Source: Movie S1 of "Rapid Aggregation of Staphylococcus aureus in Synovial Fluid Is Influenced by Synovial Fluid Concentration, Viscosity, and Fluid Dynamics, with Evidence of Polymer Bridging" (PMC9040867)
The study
The authors expose Staphylococcus aureus to fluids that mimic the joint after surgery, varying exposure time, bovine synovial fluid concentration, viscosity and fluid movement, and use confocal microscopy and image analysis to examine how the bacteria are arranged and whether they group together.

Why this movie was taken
It is one of three time-lapse films made to compare the first hour in different fluids; this one is phosphate-buffered saline (PBS) alone, with no synovial fluid or serum. The bacteria should be the methicillin-resistant LAC strain AH1726, which expresses GFP (green marks the bacteria) and is the strain given for the confocal work. According to the methods, washed cells were placed in a glass-bottomed dish at room temperature. There is a single panel, with one image every 1 min for 1 h (60 frames), ×60 magnification with an additional ×2 zoom. Imaging is described as starting immediately after exposure. No clock is printed. Scale bar 10 µm.

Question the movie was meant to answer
How are the bacteria distributed in PBS alone, and does their number in view, arrangement or grouping change over the hour?

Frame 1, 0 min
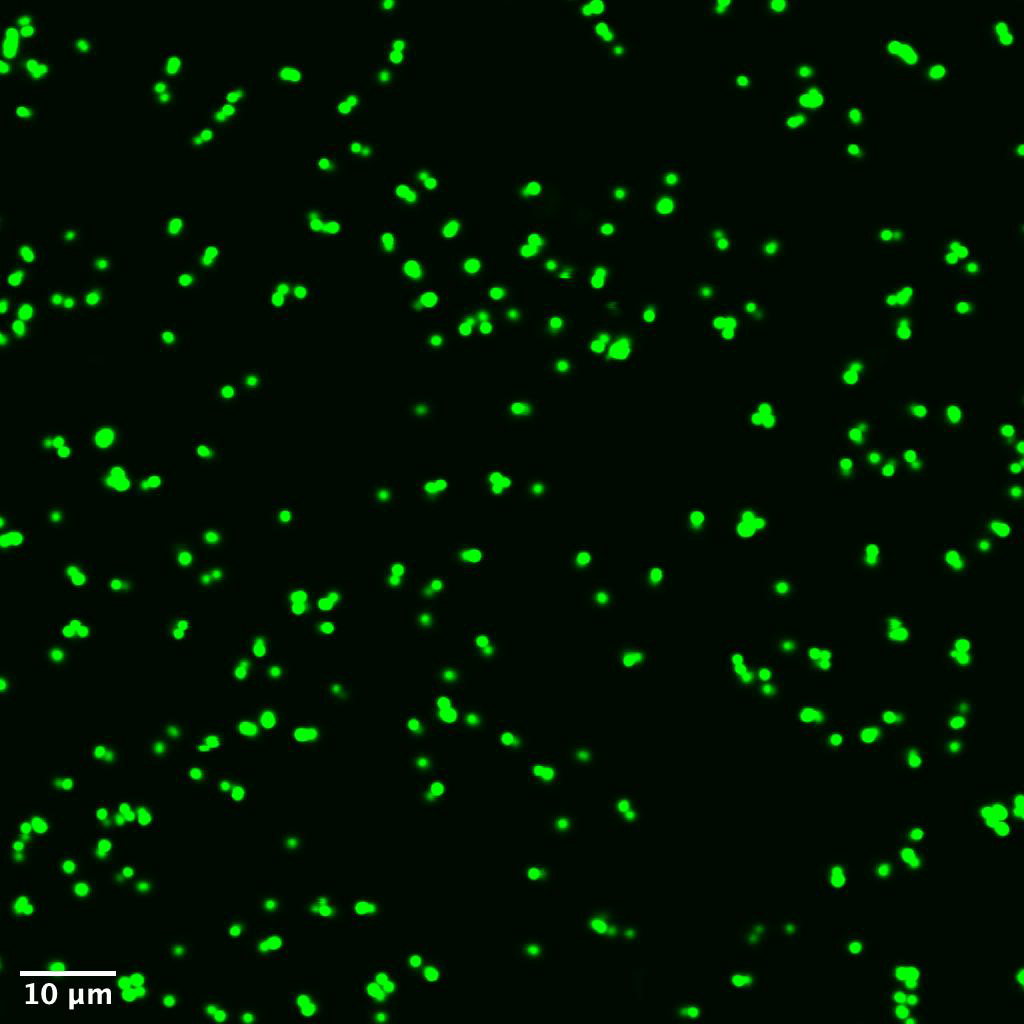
Staphylococcus aureus is a non-motile coccus about 1 µm across, so these cells can meet only by settling, Brownian motion or fluid drift, or by growing next to one another. Its daughter cells often stay joined after division, and successive division planes differ, so pairs and small irregular clusters arise without any aggregation. In synovial fluid, other work shows that surface adhesins such as clumping factor A and the fibronectin-binding proteins bind host fibrinogen and fibronectin, which bridge cells into large aggregates. PBS supplies neither these proteins nor nutrients, so this film asks what the cells do over an hour without host bridges or much fuel for growth.

At the start the population is dispersed: GFP marks a few hundred cells spread across the field as singles, pairs and compact groups of roughly three to six, with open fluid between them. The touching pairs and triplets are probably mostly division products or small clumps that survived washing, though one frame cannot exclude very early contacts. Many cells lie sharply in the focal plane, presumably at or near the glass, while the fainter, blurred ones probably sit above or below it. Later gains in cell number could therefore reflect settling rather than division.

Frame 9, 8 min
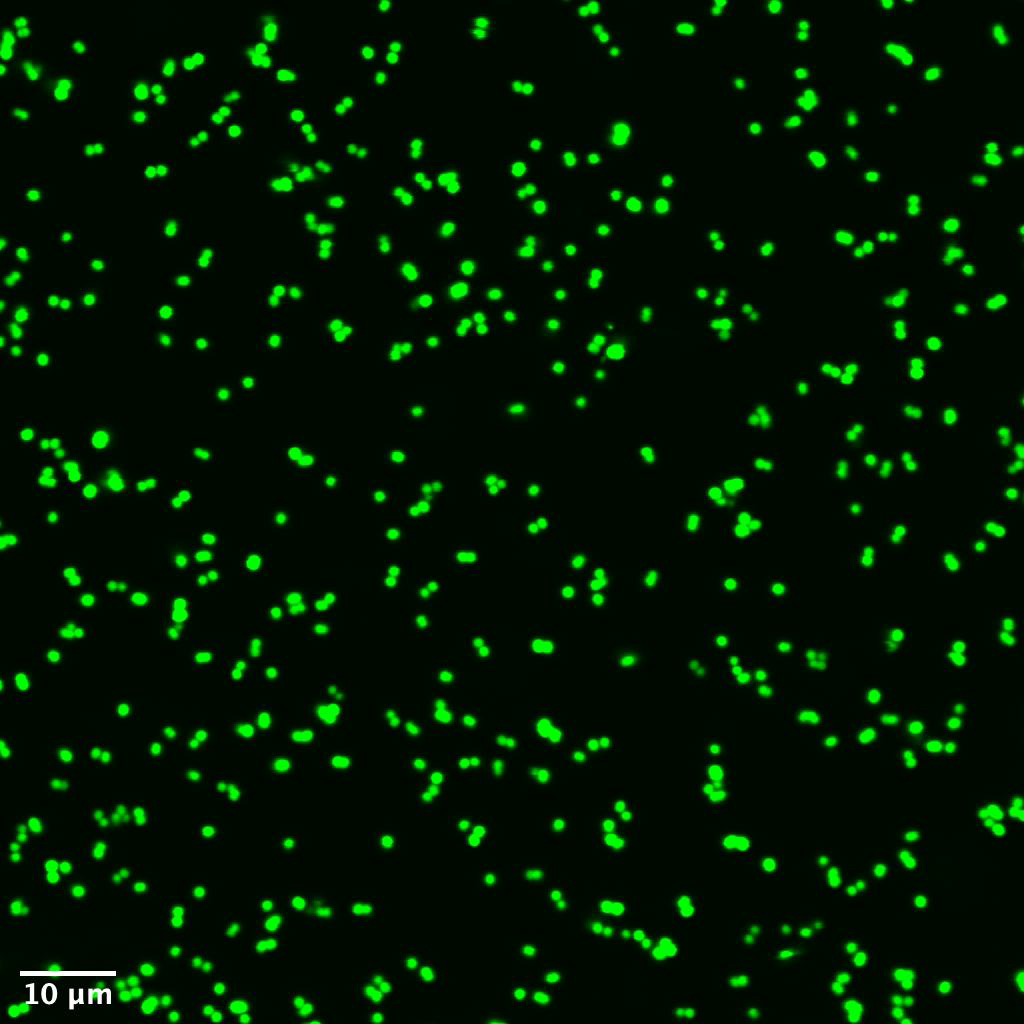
Cells are raining onto the imaged plane, so the population becomes much denser, apparently without aggregating. Most of the original singles, pairs and clumps keep their places and arrangement, while newcomers appear minute by minute in formerly open fluid, already as singles, pairs or compact clumps. Division would instead add cells beside existing ones, and such a large rise in eight minutes is far too fast for S. aureus at room temperature in nutrient-free buffer. A dense 1 µm coccus should sink a few micrometres per minute, which fits this steady supply and supports the earlier suspicion of settling.

Once down, cells barely move sideways, so they are probably held by weak adhesion to the glass. A few groups do enlarge, but mainly where newcomers land beside one another or beside residents; such proximity need not mean bonding. Many residents look fainter than fresh arrivals, probably from GFP bleaching or slight focus drift rather than cell loss.

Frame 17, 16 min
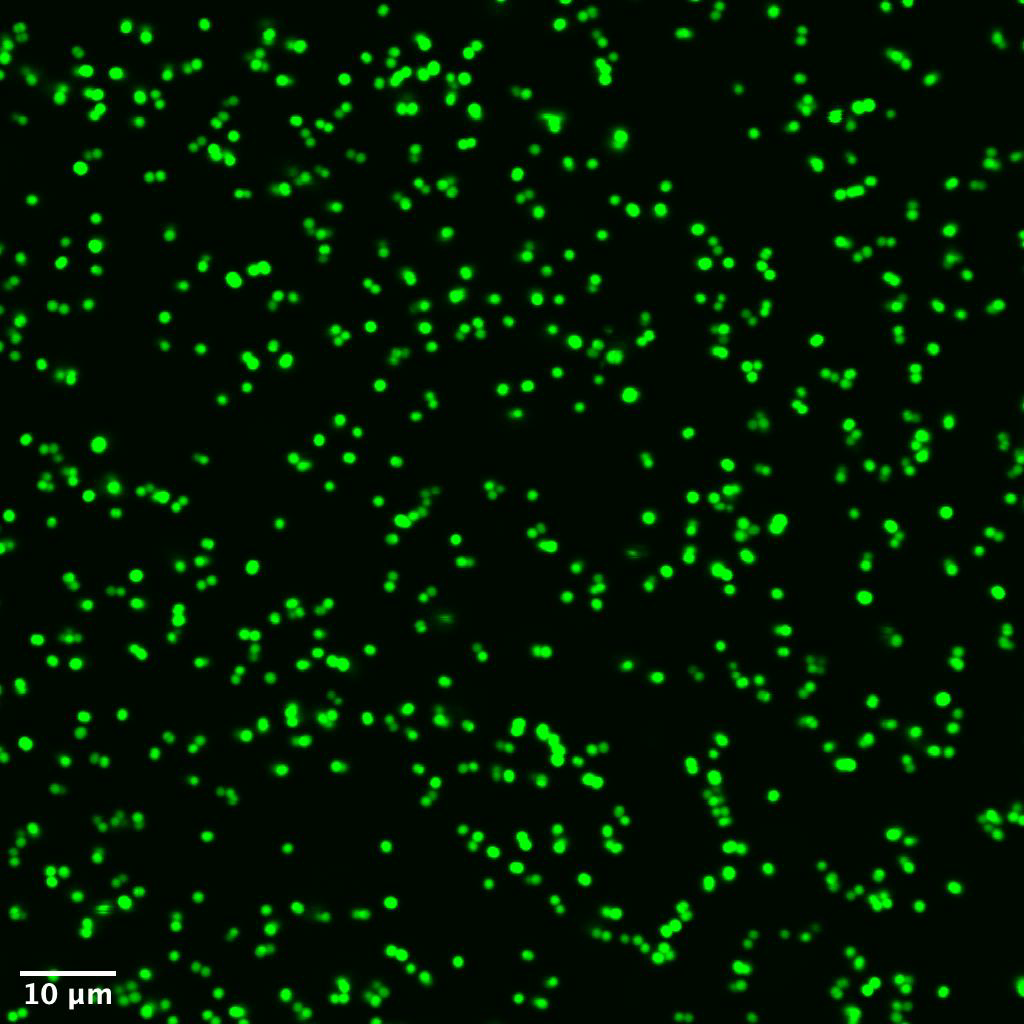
Settling continues to fill the surface with *S. aureus*, with little sign that the cells seek each other out. Newcomers keep appearing as bright singles, pairs and compact clumps, at a steady 20 to 30 newly occupied spots a minute, while nearly all residents keep their positions and neighbours. Some groups lengthen or thicken because an arrival lands beside them, but neighbours do not draw together and wide gaps remain. That is what random deposition on an increasingly crowded surface would produce, without bridging; exponential growth would instead speed up as cells accumulate.

Brightness now roughly tracks time on the surface: fresh arrivals are bright and sharp beside dim older residents. GFP bleaching under repeated scanning would produce this. Focus drift could add to it, because the cells of a tilted pair or clump sit at different heights and the upper one would fade as the focal plane moves; the dimming alone cannot separate the two.

Attachment is not equally firm. A few cells appear streaked because they move during the scan, and one resident pair changes orientation and sharpness between frames without leaving its spot. It is probably held by a loose tether and jostled by Brownian motion.

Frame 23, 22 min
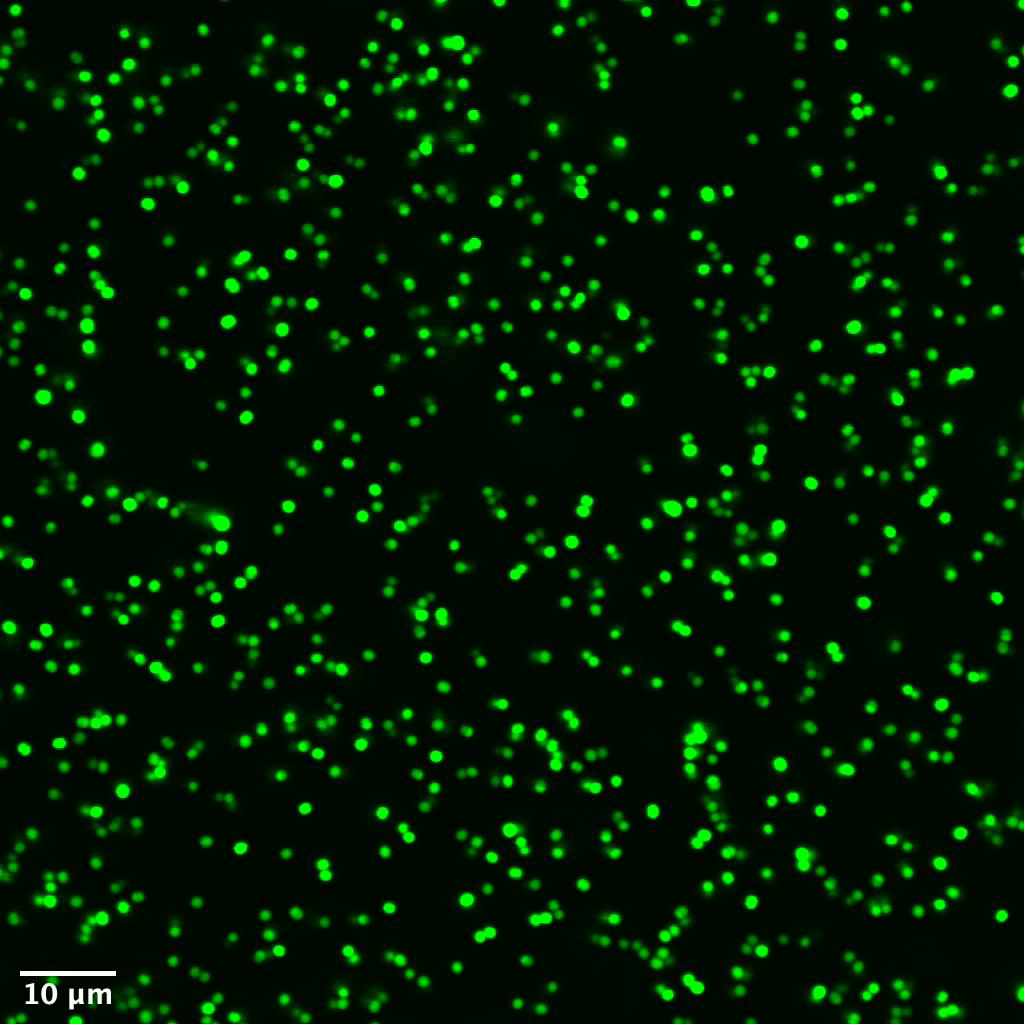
Sedimentation is still feeding the surface, and the few larger groups are being built by arrivals from above rather than by residents moving together. The clearest case began as a loose line of separate cells: one bright newcomer landed beside them by 18 min, then several more arrived together at 21 min, making a compact clump while its older members kept their places. Most other newcomers still come down as singles or pairs in open fluid, and wide gaps remain. Contact does not prove bonding, but chance landings, plus a few small clumps already formed in suspension, would explain it.

At a few micrometres per minute, cells landing now probably started roughly 50 to 100 µm above the glass, so the continuing supply suggests the fluid overhead is not yet depleted. Residents keep dimming in place, again consistent with bleaching. One bright arrival at 20 min stays put but has a blurred tail by 22 min; it is probably a loosely attached cell or clump, partly above the focal plane.

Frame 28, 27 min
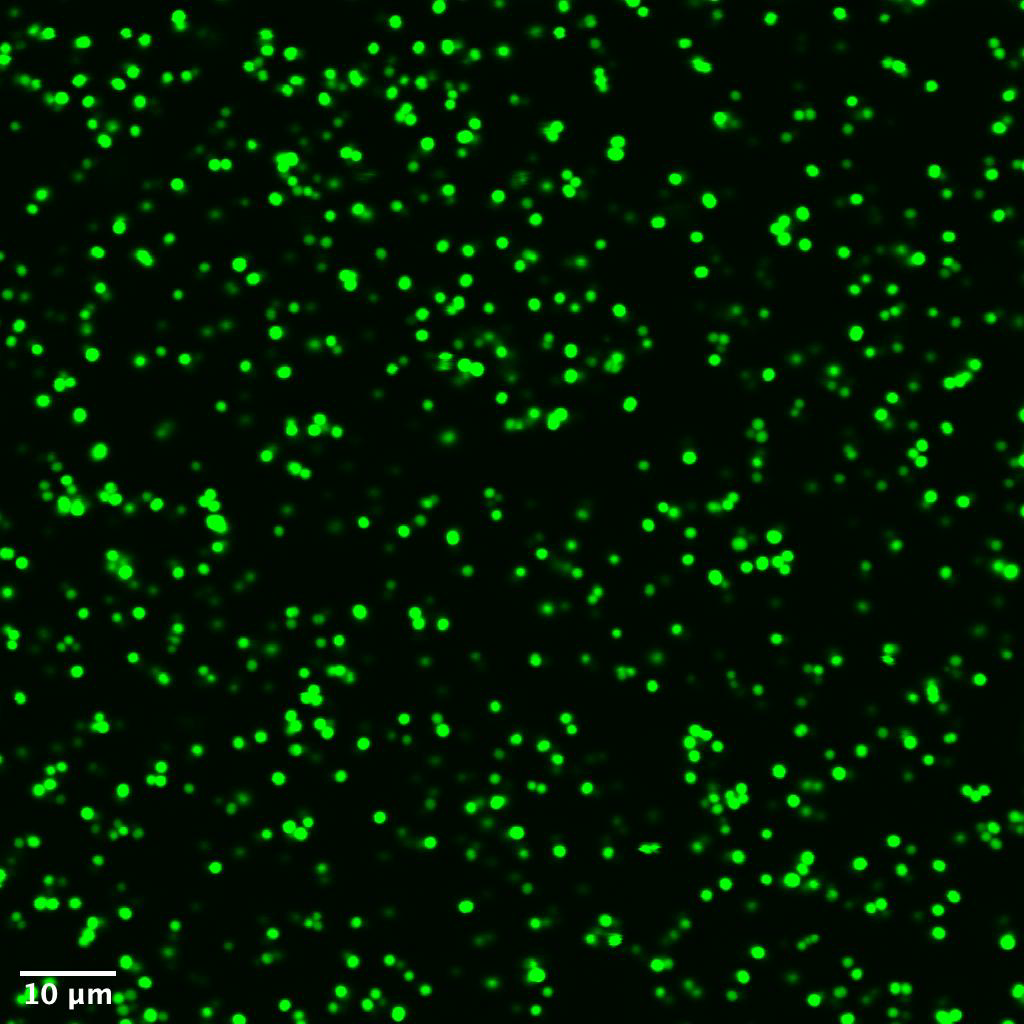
Until 26 min, sedimentation continues quietly: residents hold their places while singles, pairs and small clumps land among them. The blurred arrival noted at 22 min stays put and gains a neighbour at 23 min, without residents visibly converging.

Between 26 and 27 min, the whole population seems to change at once, but the pattern says that the focal plane jumped rather than that *S. aureus* moved. About two thirds of the residents fade or vanish, many leaving a faint blur where they sat, and about as many cells come into focus. Nearly nine in ten of the newly visible ones lie within one cell width (1 µm) of a resident, in all directions and far more often than chance. Fluid flow would push cells one way, and bonding or detachment would not strike the whole field together. The newly visible cells are therefore probably the partners, most likely the upper ones, of pairs and clumps that stand tilted on the glass, and the hidden residents are probably still beneath. The bright pair that landed at 24 min seems to gain and rearrange cells for the same reason.

Many of these partners had been seen earlier, faded, and are now bright again, so bleaching alone did not dim the residents: focus drift had been leaving the upper cells behind. A single plane thus undercounts the layer and can make a standing pair look like one cell. Wide gaps still separate mostly small groups.

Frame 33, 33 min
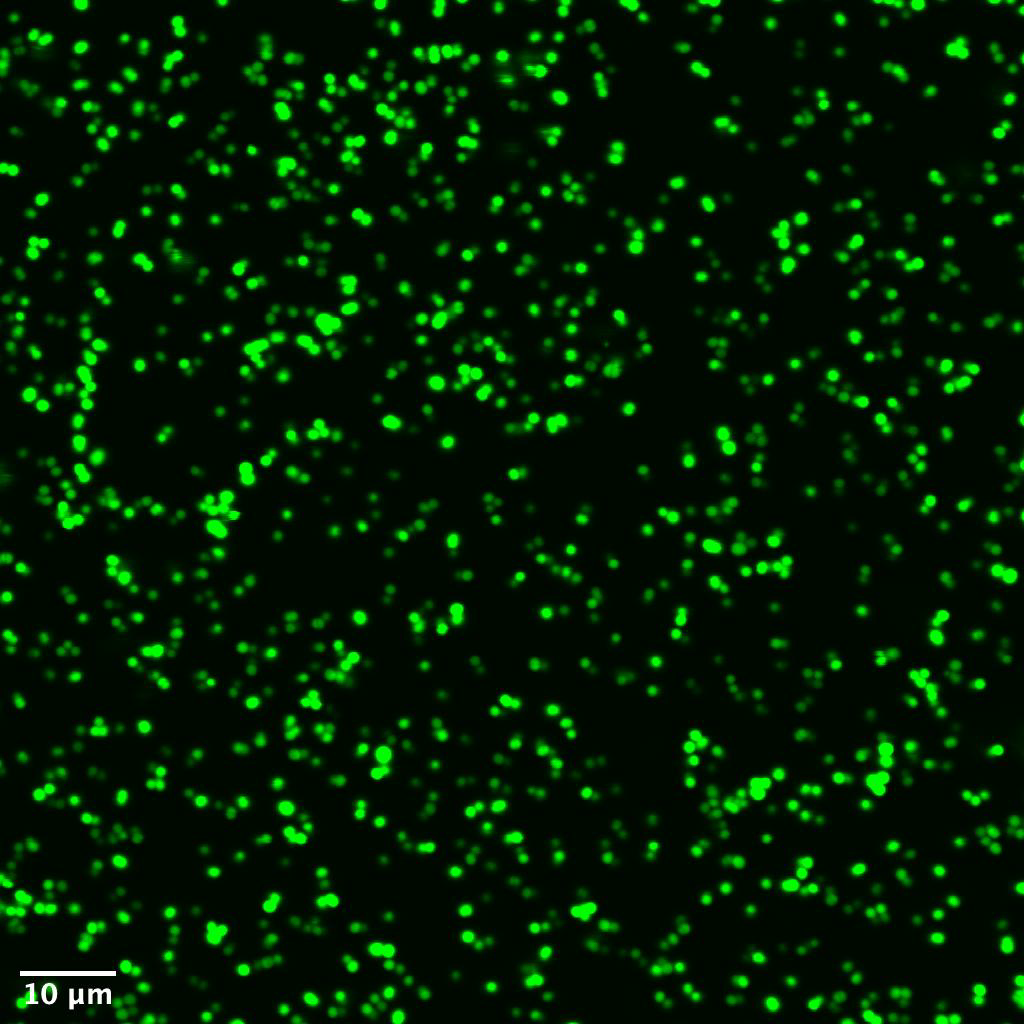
Sedimentation continues after the focus jump of 26 to 27 min, and *S. aureus* cells that had dropped from view begin to reappear in their old places, as they should if they had never detached. The visible layer becomes clearly denser, but only about half of the newly visible, lasting spots lie on ground not occupied before; the other half are returning residents, which start faint and brighten as focus drifts back toward them.

The film also catches clumps apparently arriving from above. In the crowded area toward the left, a faint, streaked object over open fluid at 31 min is a bright, compact group by 32 min and stays there. Likewise, a blurred arrival at 29 min is followed by sharp new cells at that spot by 31 min, helping turn a loose row of residents into a nearly continuous string. Some clustering therefore probably began in suspension, or survived washing, and larger clumps sink faster than singles.

Other groups grow as newcomers land beside them, without residents converging. Strings and clumps now stand out, partly because the upper and lower cells of tilted groups are starting to show together, but empty gaps remain. Chance contacts in a crowded layer are sufficient to explain the rest.

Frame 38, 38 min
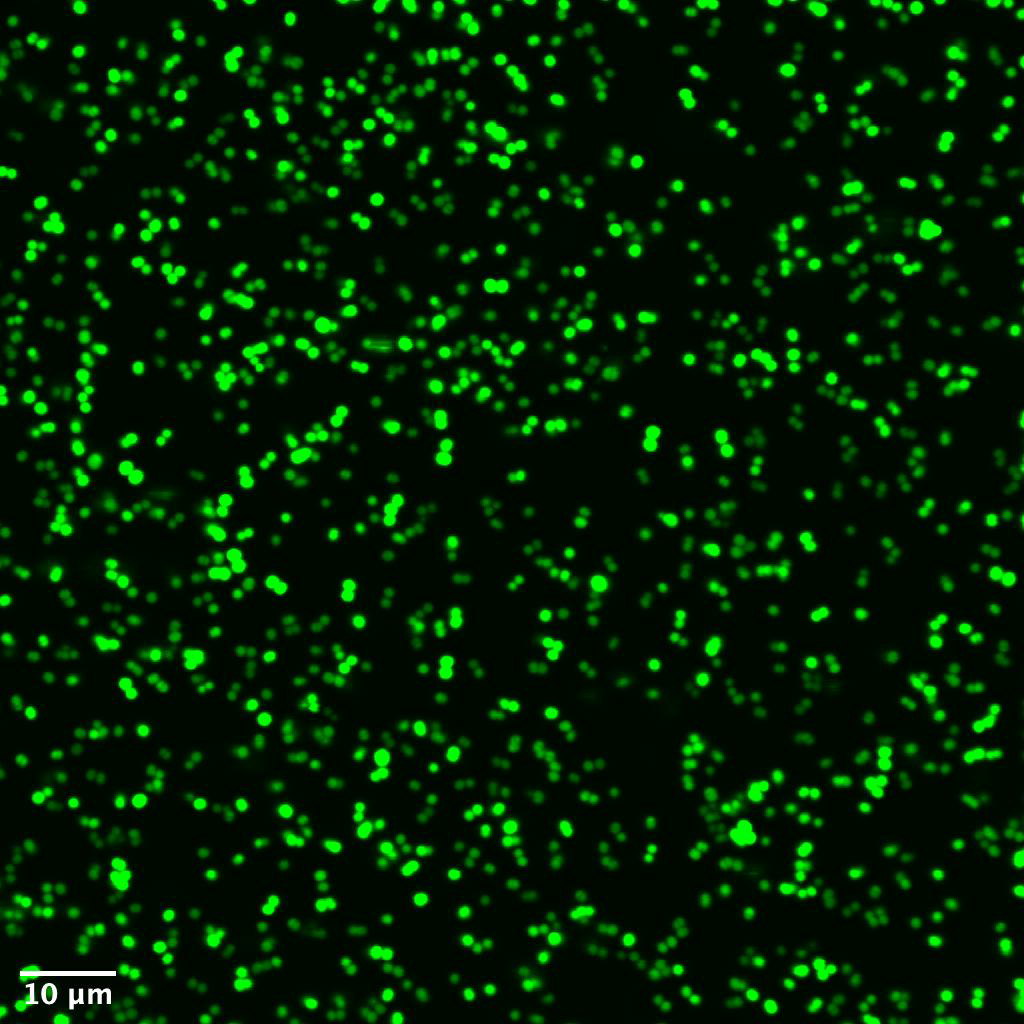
Sedimentation is still adding *S. aureus*, at roughly 30 newly occupied spots a minute, and small preformed clumps account for part of the apparent grouping. A compact cluster of about four cells appears at 34 min beside the central string and then keeps its shape. Another appears complete between 37 and 38 min in the crowded lower-right area. Elsewhere, a streaked object at 36 min is replaced by a sharp, compact group at 37 min, consistent with a clump caught while settling. Other newcomers land as singles or pairs, including in open fluid.

About half of the newly visible cells, however, are older residents coming back into focus in places they already held before 27 min; about three quarters of that earlier layer is visible again. Upper and lower cells of tilted pairs are now in view together, so many cells look doubled. That raises the apparent number and closeness of cells without any new contact.

Residents mostly hold their places, and the string near the left edge keeps its spacing as it dims, so it is not tightening into an aggregate. Its near-continuity was probably chance deposition.

Adhesion is not assured on contact: a streaked group beside a resident pair near the upper right at 37 min is absent at 38 min, so it probably drifted away or out of focus. Gaps are narrowing through crowding, with no visible convergence.

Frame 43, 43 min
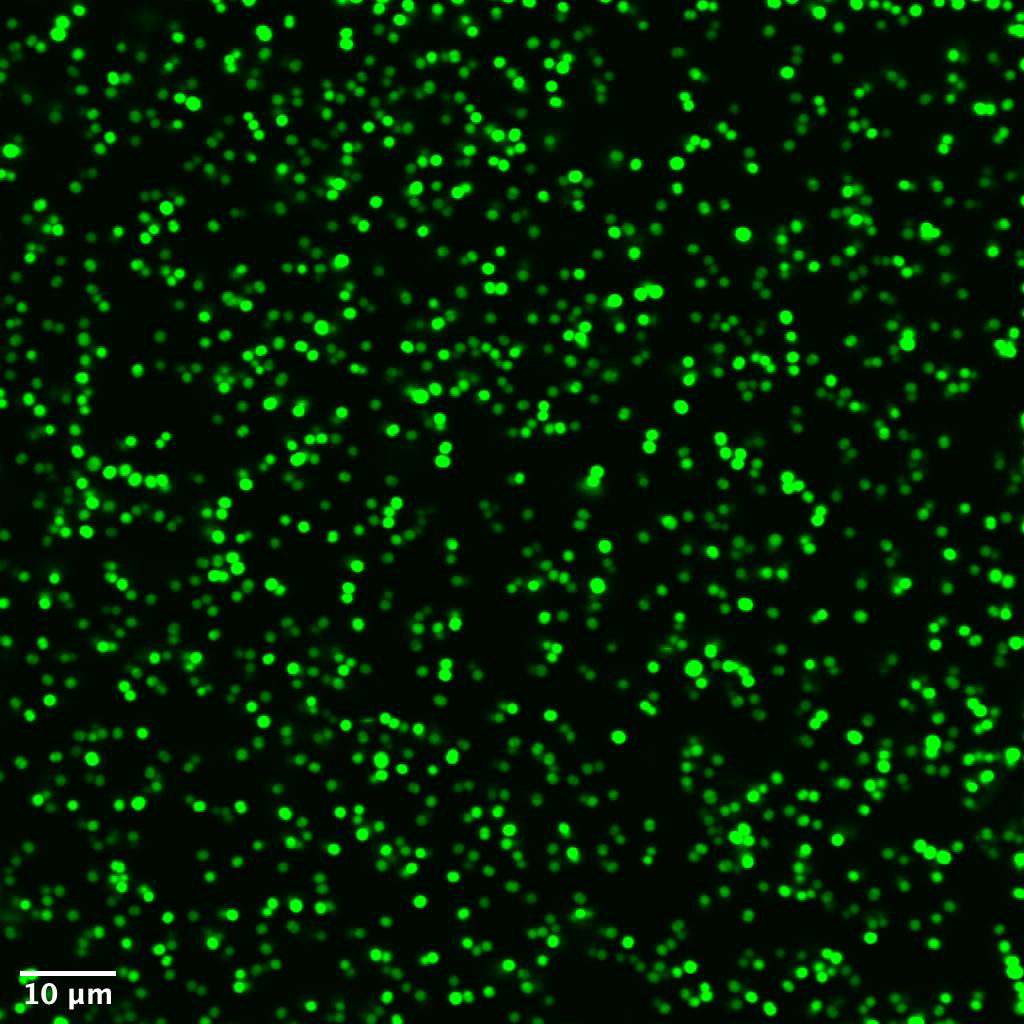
Settling, not multiplication, is still adding to the *S. aureus* layer, at about 25 newly occupied spots a minute, and some cells come down already grouped. A compact cluster appears near the right edge at 39 min and stays there. Between 42 and 43 min, several bright pairs and clumps land almost together right of centre, forming a loose diagonal trail with gaps between them. They may have sunk as a patch of associated cells, or simply as neighbours in the same bit of fluid.

The number visible nevertheless levels off, because upper cells are leaving the focal plane about as fast as new ones land. By 41 min about 94% of the cells seen at 26 min are back in the same places. The change at 26 to 27 min therefore hid the lower cells without moving them, and the layer is firmly held in PBS.

Other groups grow piecemeal: cells arriving by 39 min turn a resident pair on the left into a short row, and a new pair at lower right becomes a trio by 42 min. Older members barely move, so deposition rather than convergence still explains these groups.

Settled clumps dim without tightening. Many cells that looked doubled at 38 min look single and round by 43 min, probably because only the lower cell of each tilted pair is still in focus.

